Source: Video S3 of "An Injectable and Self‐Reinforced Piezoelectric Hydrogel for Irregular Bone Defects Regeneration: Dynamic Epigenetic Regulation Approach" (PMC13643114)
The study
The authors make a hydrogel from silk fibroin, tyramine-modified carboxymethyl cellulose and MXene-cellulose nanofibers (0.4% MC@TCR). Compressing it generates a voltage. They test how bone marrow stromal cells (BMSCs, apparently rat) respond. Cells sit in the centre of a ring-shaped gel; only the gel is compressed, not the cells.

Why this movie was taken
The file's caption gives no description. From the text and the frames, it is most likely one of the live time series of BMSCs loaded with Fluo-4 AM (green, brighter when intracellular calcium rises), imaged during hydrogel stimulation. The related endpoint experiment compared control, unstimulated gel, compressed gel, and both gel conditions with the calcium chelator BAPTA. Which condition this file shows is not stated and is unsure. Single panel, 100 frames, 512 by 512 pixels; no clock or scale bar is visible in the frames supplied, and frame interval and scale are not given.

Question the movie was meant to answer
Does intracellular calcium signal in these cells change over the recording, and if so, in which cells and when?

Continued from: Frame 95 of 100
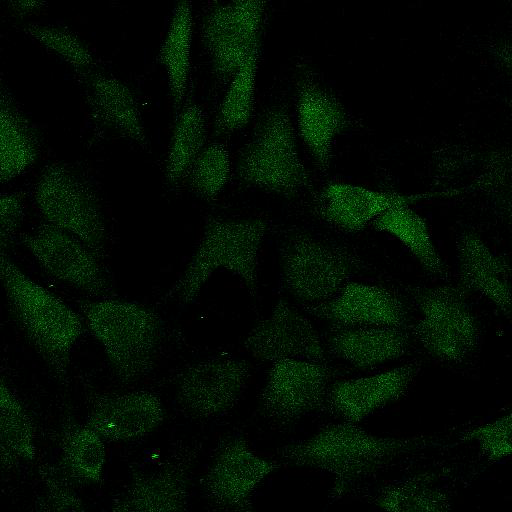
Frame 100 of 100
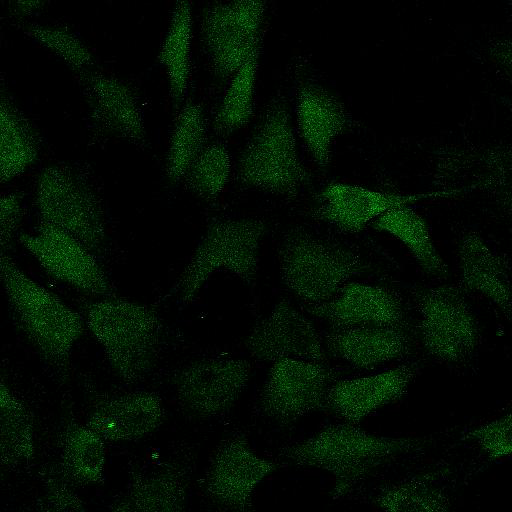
The elongated stromal cell at left fires its fifth calcium transient, only a frame or two after I noted that it was due. Its Fluo-4 rises slightly at frame 96, climbs clearly through 97 and 98 as the darker nucleus fills in, peaks around frames 98 to 99, and is just starting to ease at frame 100. Peaks spaced 22 to 24 frames apart across the recording make this the strongest case for an intrinsic oscillator, probably paced by store refilling and IP3-receptor recovery. The oval, left-edge and large spindle cells around it show no matching rise, so no relay is needed to explain it. The arch-shaped cell's slow second rise peaked near frames 96 to 97 and is easing.

Other cells stay near baseline. Over the whole movie, about half the cells at least doubled their signal, most of them first between frames 7 and 36, and several repeated. Those staggered first transients lifted the field's average by about a third around frames 20 to 22 before it fell back, so the response was broad but neither synchronous nor lasting. Spontaneous oscillation could produce this pattern; without the condition or stimulus timing, a gel effect cannot be inferred or excluded.

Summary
The stromal cells keep resting calcium low by pumping it out and into the ER, so brief channel entry or IP3-receptor release can act as a signal. Here, Fluo-4 reports a broad but staggered burst of transients. A bottom-edge cell is already active at frames 1 to 2. The left-hand cells follow: the elongated cell peaks near frame 7, the left-edge cell near 9, the upper-left spindle near 10, the oval cell at 15 to 16 and the large spindle at 19. Recruitment then spreads to the arch-shaped cell (19), the right-hand pair (22 to 23), and the slender (23), right-edge (26), broad (28), triangular (29) and large upper (36) cells. The field's average signal rises by about a third around frames 20 to 22, then falls back.

Several cells repeat. The elongated cell peaks near frames 7, 30, 52, 75 and 98; the spindle cell near 10, 41 and 73; the triangular cell jumps at 28 and 76. The broad-based cell stays high from about frame 42 to 57. Signals return towards each cell's baseline, presumably as sources close and pumps clear calcium. Activity is sparse around frames 83 to 95, then the arch-shaped and elongated cells rise again.

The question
Yes, intracellular calcium changes, in most cells to some degree and at different times. About half of 34 cells followed at least doubled their signal, and roughly two thirds rose by half or more. Frame 18 shows the oval, large spindle and arch-shaped cells active, frame 23 the slender cell and the pair, frame 31 the elongated, triangular and large upper cells, frame 64 the left-edge cell, and frame 100 the elongated cell. The rise is neither synchronous nor lasting. The movie answers which cells and when clearly for strong transients, less so for weak ones, because Fluo-4 is not ratiometric and the frame interval is unknown.

The paper's four other Fluo-4 recordings look very different: their cells mostly dim steadily, by about half, and only one shows transients in a few cells. This field is therefore unusually active within the set. If the five files follow the five conditions in the order listed, this would be the compressed gel without chelator, but that is a guess. One field per file and an unmarked stimulus do not show that the gel caused the activity. In other work, about 81% of human mesenchymal stem cells on glass oscillate spontaneously (PMC4203723).

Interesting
1. Some cells keep their own pace: the elongated cell repeats every 22 to 24 frames, and the upper-left spindle and right-edge cells, far apart, each every 31 to 32. This could reflect IP3-receptor recovery and store refilling; in mesenchymal stem cells oscillations are thought to start with released ATP, followed by IP3-driven release and store-operated entry (PMC5397732). I am fairly confident of the repetition, less of the mechanism. Longer unstimulated and stimulated recordings with IP3-receptor, SERCA or store-operated-entry inhibitors would test it.

2. First transients tend to come later with distance from the left-hand cells, and the left-edge cell twice leads the oval cell by several frames, while the elongated cell touching the oval one follows its own timing. This suggests a loose, selective spread, with low to moderate confidence, since some cells in between barely respond. Triggering one cell by calcium uncaging, with gap-junction blockers or apyrase, would test it.

3. Signal in the probable nucleus outshines the cytoplasm in most strongly active cells, about one frame after the triangular cell's jump. Nuclear calcium could influence gene expression. I am confident of the pattern, but Fluo-4 binds calcium more tightly in nuclei (PMC6373492), and thickness may add to it. Nuclear- and cytosol-targeted ratiometric sensors with a DNA stain would test it.

